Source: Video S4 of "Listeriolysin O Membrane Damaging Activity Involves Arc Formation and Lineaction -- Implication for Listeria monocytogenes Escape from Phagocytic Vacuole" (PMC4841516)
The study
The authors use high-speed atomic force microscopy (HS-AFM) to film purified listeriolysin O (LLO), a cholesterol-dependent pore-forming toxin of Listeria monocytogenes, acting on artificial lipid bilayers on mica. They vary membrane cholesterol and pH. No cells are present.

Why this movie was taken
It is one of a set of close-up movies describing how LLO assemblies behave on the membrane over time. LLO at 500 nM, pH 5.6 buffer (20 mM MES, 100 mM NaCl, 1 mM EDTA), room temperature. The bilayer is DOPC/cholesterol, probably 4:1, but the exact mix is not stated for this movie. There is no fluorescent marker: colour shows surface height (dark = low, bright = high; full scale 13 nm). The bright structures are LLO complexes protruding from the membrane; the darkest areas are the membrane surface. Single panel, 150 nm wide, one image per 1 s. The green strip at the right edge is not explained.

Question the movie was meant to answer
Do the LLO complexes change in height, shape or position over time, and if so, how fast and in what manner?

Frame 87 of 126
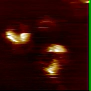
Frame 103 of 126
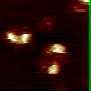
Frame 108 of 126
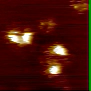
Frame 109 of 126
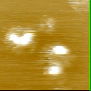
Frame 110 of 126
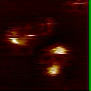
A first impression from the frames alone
Tall LLO collapses piece by piece into a low state at the same site, lower than an ordinary inserted pore. Seen: tall LLO is lost in separate steps (larger arc between frames 79 and 83, corner assembly near 103-104, V from 110, arc fragment 118-119, short segment 119-122). Each loss leaves low, streaky material at or beside the old site, and nothing tall returns at the end. Pieces within one complex fall at different times, so this is not one concerted transition of the whole assembly, and a reference shift cannot be the sole cause. Known: prepores of this family drop from about 10-11 to about 7 nm on insertion. The notes measured only about 2-4 nm at the end. Inference: short oligomers may be the units that lower independently. The low height could mean a lytic rim with thinned lipid, a compressed or tilted state, or mobile LLO averaged by the tip.

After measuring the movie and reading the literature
Toxin arcs drop piece by piece, unusually low
In one film, four of four measurable pieces of a listeria toxin assembly dropped from about 10 nm to flickering patches mostly 2-4 nm above the membrane, the three pieces of one complex at three different times, but two of the drops came with imaging jumps and so may have been helped by the probe.

Listeriolysin O first stands tall on the membrane as arcs (prepore, 11.1 nm) and then drops on insertion (pore, 7.3 nm; source Fig 1b). This movie is the authors' example of the drop (Fig 2d, e). The cause cannot be tested here: there are no raw heights, force series or locked mutant.

Separate falls, seen. Four of four scorable pieces are lost, the three pieces of the C at three times. Its left stretch goes in frames 81-83 (tall area 889 to 568 nm2), its top in 118-119, its bottom in 120-123; the V falls at 108-110. About 34 s separates the first two C losses, so this is not one sweep through the C.

Evidence against independence. The V falls exactly at a whole-image offset (frame 109). Its last fragment, which had returned at 10.6 nm in frame 116, vanishes in the same interval as the C top, in another complex, as the background shifts. Only two of four losses are free of such jumps. The probe may have helped the others.

Low end state. 64 of 67 late maxima are 1.5-5.5 nm, well above bare membrane. No discrete level appears, and the V sits near 5-7 nm in frames 111-117, so a normal pore-height stage may come first. The comparison with a normal pore is weak: five of six S9 windows read 6.7-7.7 nm through the same palette, one reads 5.5, and S8 windows are mostly 2.6-4.2 nm with noise included.

Other movies. S5 repeats the loss for one of two pieces and leaves a still lower patch. S3's single assembly never collapses in 12 frames sampled over 600, though it lowers from 9.6 to about 8 nm. Routine scanning alone thus does not flatten every assembly.

Explanation. Most likely (about 0.6) arcs convert separately; the low remnant is perhaps a mobile lytic patch of LLO and disturbed lipid (about 0.45). Separate oligomers, lipid loss and LLO on mica are inferred. A blurred ordinary pore and probe-driven collapse are live rivals.

Novelty. The stepped loss is in the source figure, though described as rapid, entire and cooperative insertion. The nearest paper I opened, PMC5381700, already shows LLO oligomers part inserted and part tall in still images, all at least 7 nm high. Streptolysin O inserts along an oligomer like dominoes (PMC9884259). What is left is the timing of separate losses in one C and an unremarked end height below 7 nm in one movie, which is a lead and not a demonstrated new state.

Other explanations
1. Ordinary 7 nm pore, lowered by motion or imaging. For: streaks in every low patch; authors call it pore; V reads about 5-7 nm in frames 111-117, and C bottom 4-6 nm in frames 121-122. Against: 99th percentile 4.3-4.9 nm in frames 123-126; the same palette reads medians of 6.7-7.7 nm in 5 of 6 scored S9 windows. But the sixth S9 window has median 5.5 nm, and 5 of 6 S8 windows have medians 2.6-4.2 nm (one 6.9), mixing noise and low arcs, so the comparison is weak. About 0.3.
2. Tip- or feedback-driven collapse. For: 2 of 4 losses sit at offsets, two complexes change together at 118-119; force can drive this transition in a relative (PMC4714976 abstract; PMC9884259). Against: C left and C bottom have no comparable jump; S3 stays tall; the S5 neighbour stays tall to frame 176; stated free amplitude about 1 nm. About 0.2 as sole cause; about 0.45 for V.
3. Detachment of tall arcs leaving residue. For: V fragment moves and returns at 116-117. Against: remnants stay in place. About 0.15.
4. Display artefact only. For: frames 39-57 and 109 are offset and clipped; palette test shows up to about 40% disagreement between low and high ends, part of it from clipping. Against: pieces in one image change at different times. Under 0.03 for the drop; it does limit the absolute low height.
5. One domino sweep through the C. Against: wait of about 34 s. About 0.1; a sweep within each arc is unresolved at 1 s.

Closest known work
NEAREST, opened in passages: PMC5381700 (Podobnik 2015, LLO AFM). In 40-50% of LLO oligomers some arcs are at 10-11 nm while the rest is inserted, and insertion is called gradual; so mixed-height, piecewise LLO is known from stills. Different: all structures there protrude at least 7 nm. Left as new: seconds-scale timing of separate arc losses, and an end state reading below 7 nm, each from one complex or movie.
- PMC4841516 (source, opened): same movie, loss plotted, described as one entire insertion.
- PMC9884259 (streptolysin O HS-AFM; passages opened): insertion spreads at 50-100 nm/s along an oligomer, rings cut into arcs, 10-12 to 6-8 nm.
- PMC4381977 (suilysin; passages opened): real-time prepore-to-pore movies, arcs make pores, 4 nm drop.
- PMC4714976 (perfringolysin, abstract only): compression drives the drop.
- PMC9418332 (perforin-2, abstract only): hand-over-hand transition.

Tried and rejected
- Whole-frame reference shift as sole cause: rejected, but 2 of 4 losses are near shifts.
- A discrete low level: not shown, maxima spread 1.5-5.5 nm. In frames 61-80 low (34) and tall (117) maxima have none between at 4.5-6.5, but the low ones are the old patch, not collapsed arcs.
- Bare mica inside patches: centres near 0 nm; tip size and black clipping make this inconclusive.
- Whole-frame S8/S9 histograms: no clean pore peak. Ridge maxima: S9 medians 7.7, 5.5, 6.7, 6.8, 7.0, 7.0 (one further window too few points); S8 2.6, 6.9, 3.2, 4.2, 3.9, 4.2. S9 arcs have 40% cholesterol and their state was not tracked.
- S5 97th percentile box missed the visible loss (neighbour entered the box); total tall area shows it, 462 to 331 nm2 in frames 36-38.
- S3 control is not perfectly constant: top height reads 9.6 nm early and 7.7-8.5 nm after annealing.
- Force series, locked mutant, raw heights: cannot be run.

